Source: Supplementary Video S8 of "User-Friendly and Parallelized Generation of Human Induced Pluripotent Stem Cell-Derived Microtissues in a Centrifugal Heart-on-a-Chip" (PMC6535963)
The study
The authors build a chip in which heart muscle cells are spun by centrifuge into a row of separate dog bone-shaped chambers branching off one loading channel, where they form small 3D tissues fed by medium through a porous membrane. They measure beating from bright-field video with optical-flow software.

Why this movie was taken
To compare neighbouring tissues on one chip. It holds seven tissues made from Cor.4U human iPSC-derived cardiomyocytes (a mix of ventricular, atrial and nodal cells), on day 5; no drug is mentioned for this video. Top: bright-field, tissues numbered 1-7. Bottom: matching colour map, same numbers, presumably optical-flow motion (dark blue none or low, red high); no colour scale is given. The paper says neighbours were recorded in pairs, so it is unsure whether all seven views are simultaneous. Videos were captured at 17 frames per second; playback speed is not stated and no clock is printed. No scale bar; the chamber shaft is designed 150 µm wide and 1 mm long.

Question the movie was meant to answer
How does the beating of each tissue relate in time to that of its neighbours?

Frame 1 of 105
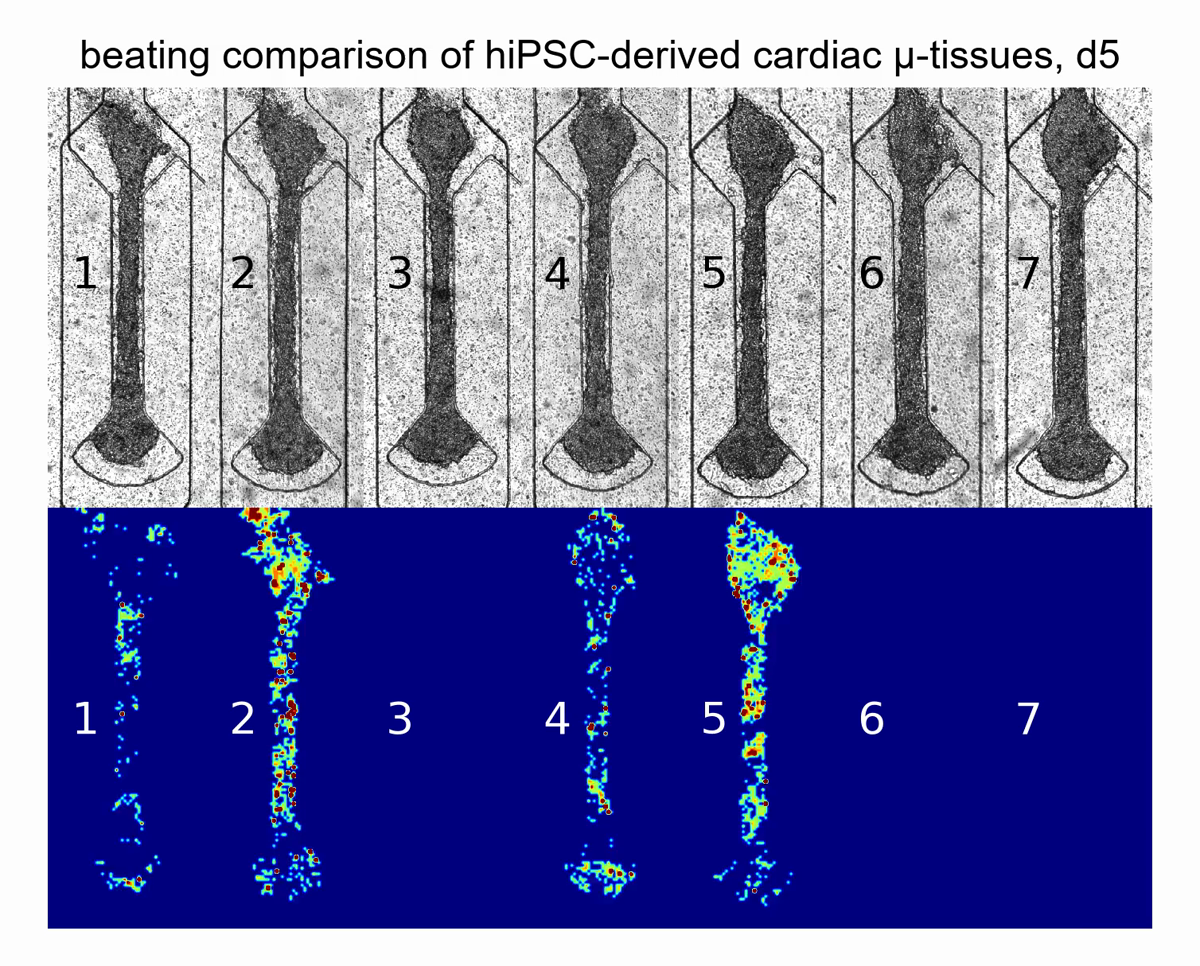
Seven separate strips of human iPSC-derived heart muscle, each formed in its own dog bone chamber, are being compared to see whether they beat together. Each dense tissue has a knob toward the loading channel, a long shaft and a knob at the blind end. The blind-end knobs stand clear of the end wall, probably because the cells compacted through adhesion and actomyosin tension after being spun in.

In such muscle generally, nodal-like cells depolarise spontaneously, gap junctions pass the action potential from cell to cell, and calcium entry triggers sarcomere shortening, so a whole strip can beat as one unit without outside pacing. Neighbours would share a rhythm only if something coupled them, such as a continuous bridge of cells; the view cuts off toward the loading channel, so such a link cannot be judged here.

At this moment the tissues are in different mechanical states. Motion runs through the shafts and channel-side knobs of 2 and 5, is weaker and patchier in 1 and 4, and is absent in 3, 6 and 7. The still tissues are probably between beats, though one frame cannot exclude silence, nor can motion magnitude separate contraction from relaxation. If the views are not simultaneous, these differences say nothing about coupling.

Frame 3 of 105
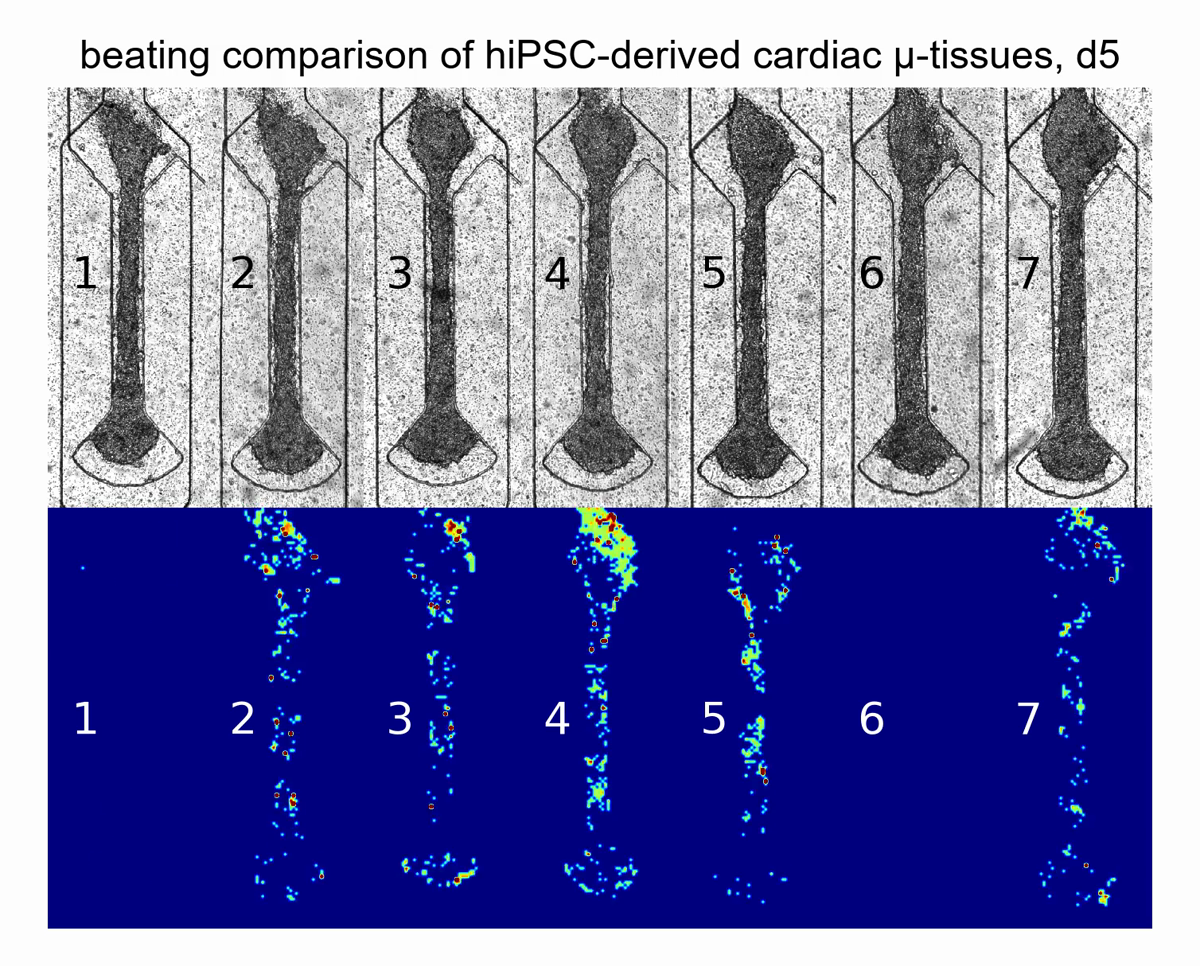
Tissues 3 and 7 now enter a movement phase, so their earlier stillness was a pause rather than silence. In each, motion appears from knob to knob within a single frame step. That fits an action potential spreading quickly through gap junctions and triggering calcium-driven shortening along the strip, although contracting cells could also tug passive neighbours, and the sampling is too coarse to show where the beat starts.

Meanwhile 1 has come to rest, and 2 and 5 are slowing along their shafts and channel-side knobs. These strips are relaxing, because in the bright-field view they are moving from a displaced form back toward their resting form, presumably as calcium is pumped back into the sarcoplasmic reticulum. Tissue 4 is also returning to rest, but its channel-side knob moves more strongly while its blind-end knob quietens, so its two ends do not relengthen uniformly. Tissue 6 remains still.

The shared onset in 3 and 7, with differently phased tissues between them, is not evidence of coupling; one coincidence could be chance.

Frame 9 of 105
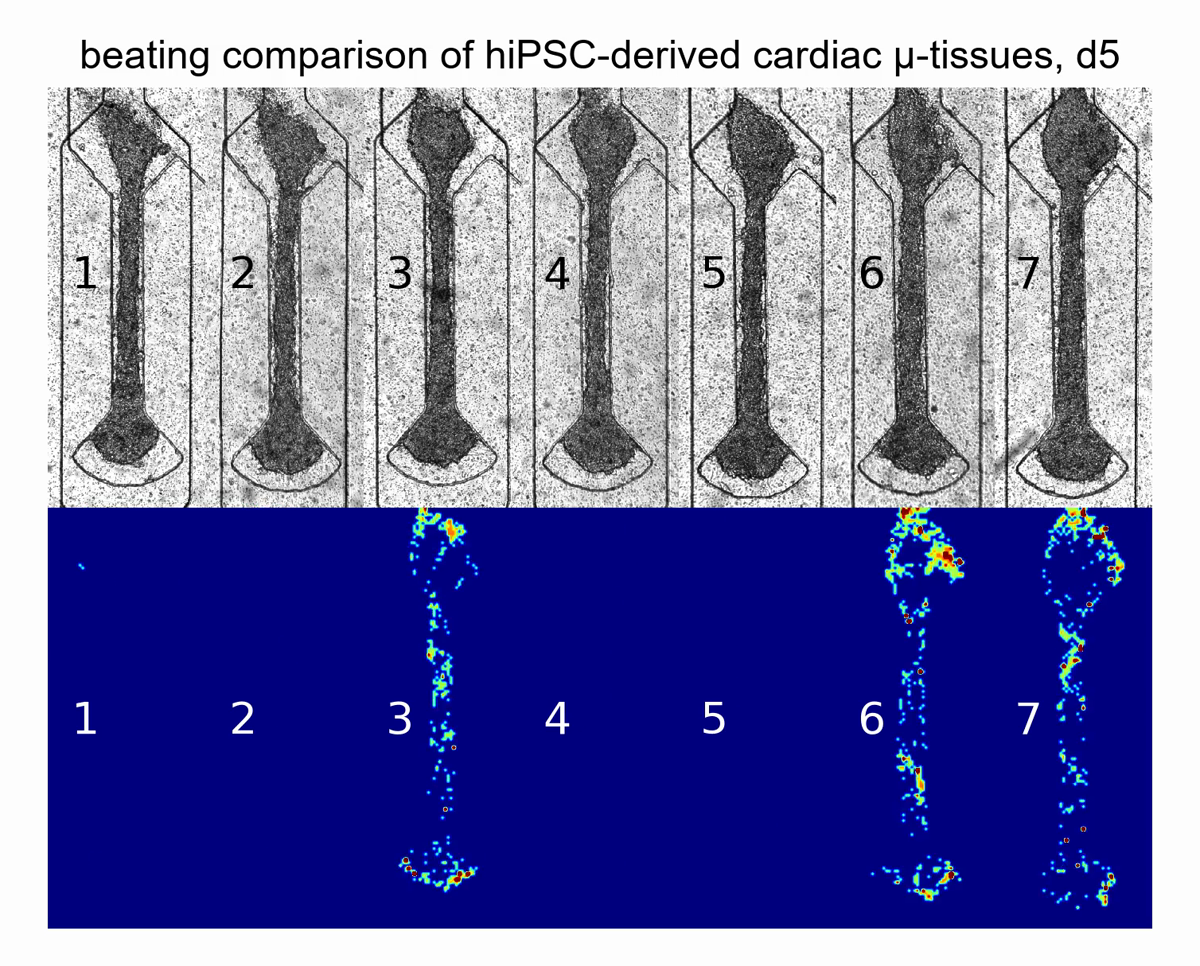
Tissue 6 starts to beat: motion appears from knob to knob in one frame step after complete stillness, so its earlier quiet was also a pause. It starts six frames after its neighbour 7. If the two were filmed together at the stated capture rate, that is about a third of a second, probably too long for an action potential crossing a short bridge of well-coupled cells. Separate pacemaking by nodal-like cells in each strip is the simpler reading, though one beat cannot settle it.

Tissues 2 and 5 fade to rest and stay still, and 4 follows slightly later, its channel-side knob quietening too. This supports the late-relaxation reading, because a pause at peak shortening should soon give way to relaxation motion.

Tissues 3 and 7 keep moving throughout, with an early surge, a partial dip and renewed motion in places. This is probably shortening passing into slower relaxation as calcium is cleared, but the map lacks direction. Tissue 1 remains at rest.

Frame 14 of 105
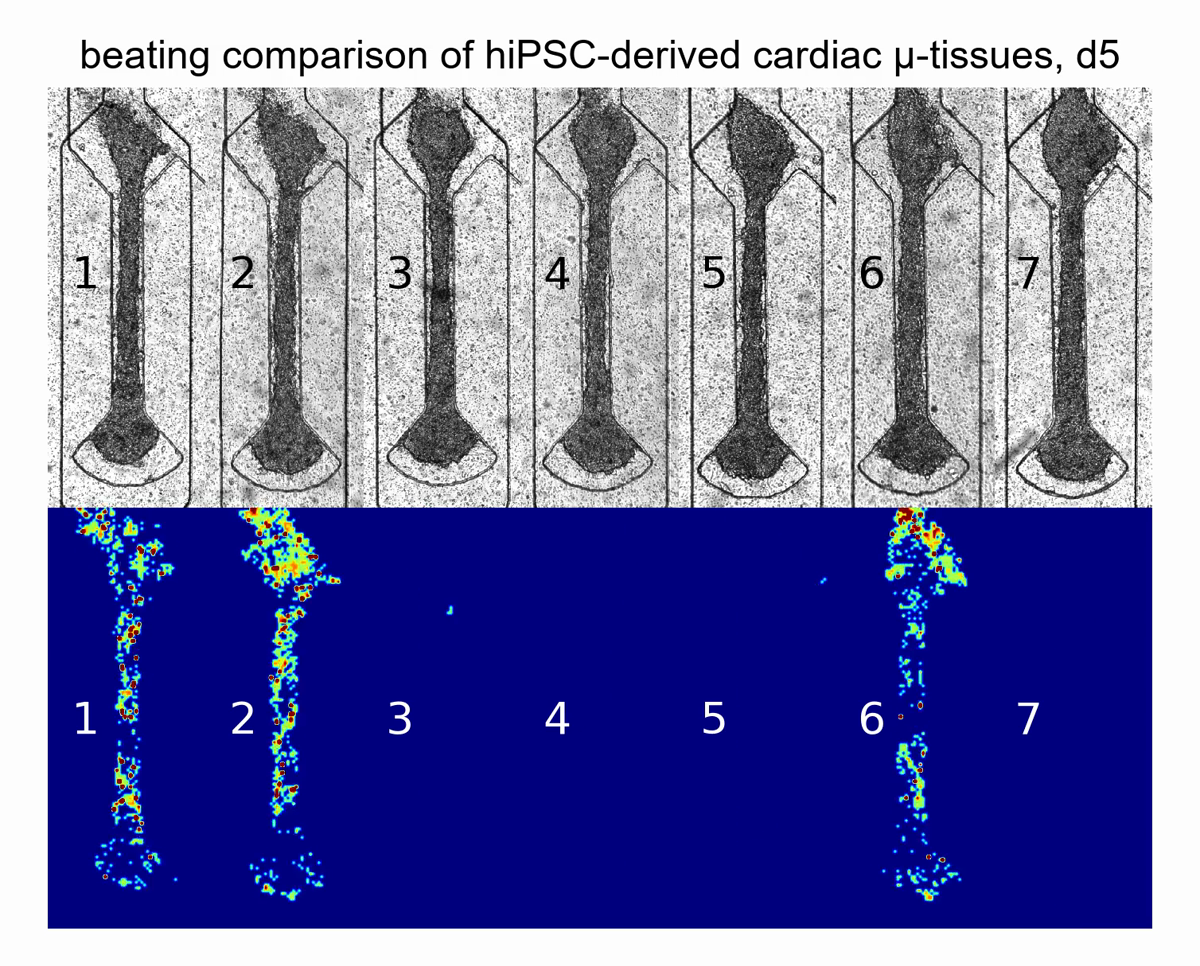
Tissues 1 and 2 begin new beats at different moments. Motion appears along all of 1, peaks one frame later and then dips, while knob-to-knob motion starts in 2 about three frames after 1 began. At the stated capture rate that is under 0.2 s. Tissue 1 also came to rest before 2 in the earlier beat, so the order has been kept. This could reflect separate pacemakers with similar periods, or slow conduction through a thin bridge; repeated beats would distinguish a fixed from a drifting lag.

Tissues 3 and 7 fade to rest almost together, roughly ten frames after their shared onset. The gradual decline supports slow relaxation as calcium is cleared. In 3, the free rim of the blind-end knob and mid-shaft patches are still moving after most of the lower shaft quietens.

A small clump of cells lying loose beside the channel-side knob of 5 also twitches, while 5 itself is still. It probably contains contracting cardiomyocytes with their own pacemaker activity, since the tissue next to it is not beating and so cannot be tugging it.

Tissue 6 is still mid-beat. Tissue 5, which quietened alongside 2, has not restarted with it, so their cycles differ. Tissue 4 also rests.

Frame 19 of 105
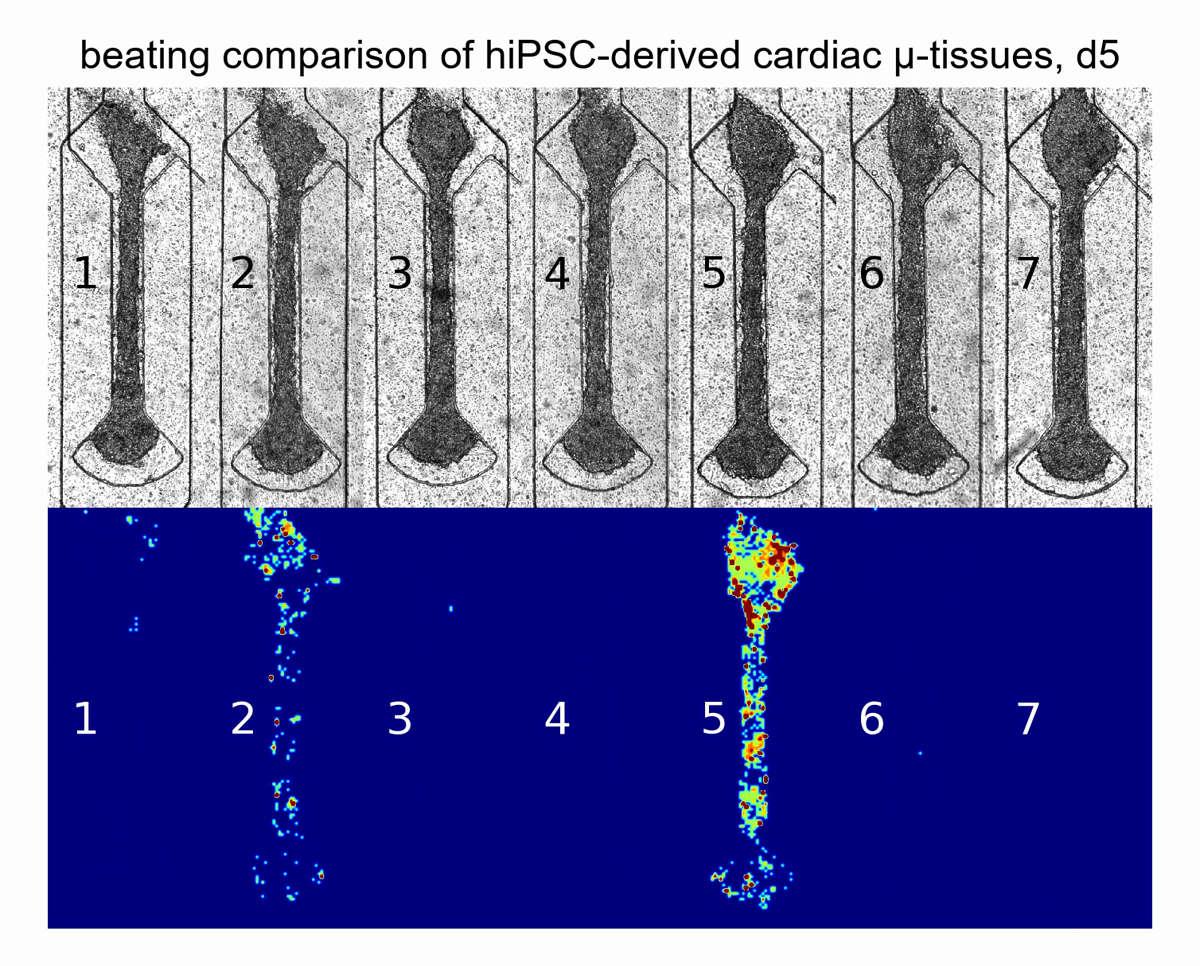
Tissue 5 starts its next beat while 6 and 1 finish theirs. In 5, motion appears first mainly in the channel-side knob and neck, is sparse along the shaft and almost absent in the blind-end knob, then fills the strip one frame later. Excitation may begin near the channel end, but larger displacement there would look the same. The last two maps of 5 look alike probably because each spans about three frames, so both cover the same jump from rest to the shortened state; they do not show a sustained contraction.

Tissues 1 and 2 each dip, surge again and decline; the second surge comes about two frames later in 2. This is shortening followed by relengthening, since the bright-field strips leave their resting form during the first surge and return to it during the second, with 2 still trailing 1. Tissue 6 rests about ten frames after onset, like 3 and 7, its channel-side flank moving longest, probably because relaxation or mechanical restraint is uneven.

Tissue 5 begins roughly four frames after 2, although their previous beats faded together. If recorded simultaneously, that favours independent pacemaking over a fixed coupling delay. Tissues 3, 4 and 7 remain at rest.

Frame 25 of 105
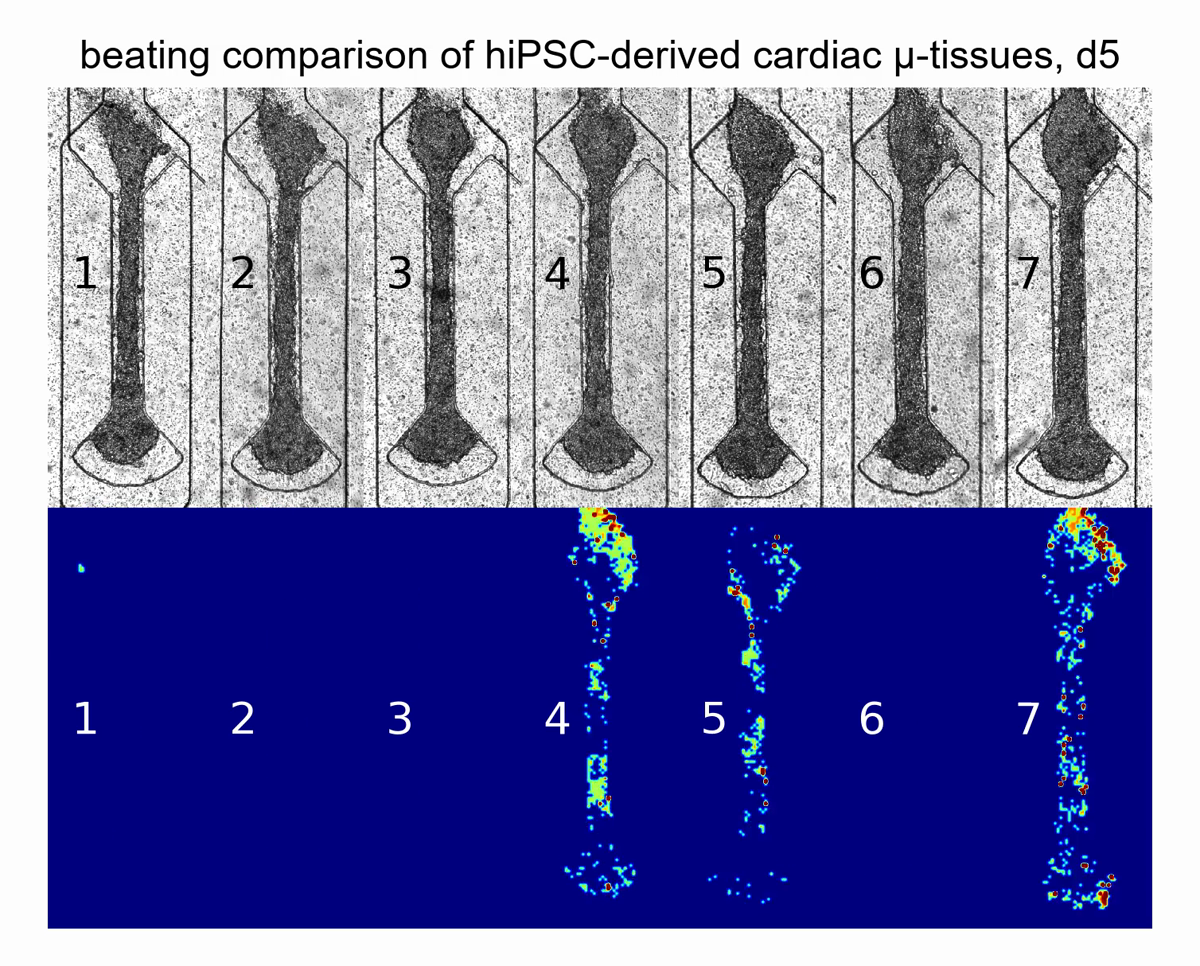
Tissues 4 and 7 start new beats at separate times. Motion appears from knob to knob in 4 just after the previous frame and in 7 about four frames later, strongest in both at the cap facing the loading channel. Uneven mechanical load could do this as well as local excitation.

Tissue 7 restarts about 21 frames after its earlier onset, roughly 1.2 s at the stated capture rate. That interval would be set by how fast its pacemaking cells depolarise after repolarising. Tissue 3, which started with 7 last time, is still silent, so their intervals differ by at least a frame or two. This weakens the case for tight coupling, though normal beat-to-beat variation could open so small a gap.

Tissue 5 dips, surges again and fades, and 4 dips then strengthens about two frames later, so the two-phase beat recurs, probably shortening then relengthening. Tissues 1 and 2 finish their beats; 6 stays at rest.

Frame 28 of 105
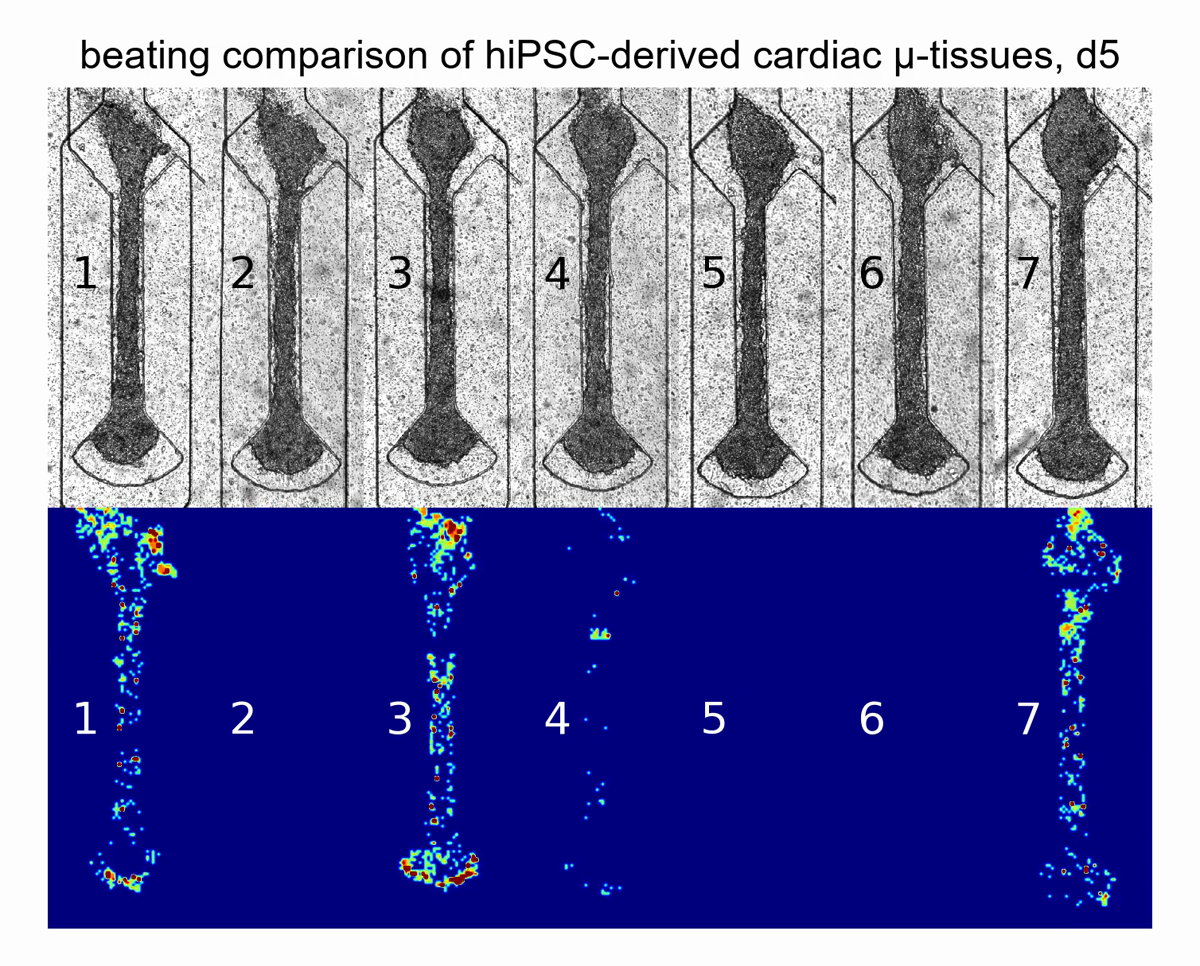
Tissues 3 and 1 start new beats, and their intervals differ. In 3, motion appears two frames after 7 restarted, roughly 24 frames after 3's earlier onset (about 1.4 s at the stated capture rate), against about 21 for 7. Tissue 1 restarts after only 17 or 18 frames, near 1 s. If capture was simultaneous, unequal intervals and a changed lag between 3 and 7 favour separate pacemaker cells depolarising at their own rates, although single intervals also include beat-to-beat variation. Tissue 2 is still at rest, so whether it again trails 1 by three frames will be a useful test.

Tissue 3 first moves sparsely in its channel-side knob and upper shaft, then one frame later strongly in both knobs. As in 5, this may mean excitation starts near the channel end, or that movement there crosses detection first.

Tissue 7 dips, then moves again in its neck and shaft, repeating the two-phase beat. Tissue 5 comes to rest, 4 nearly so, and 6 stays at rest.

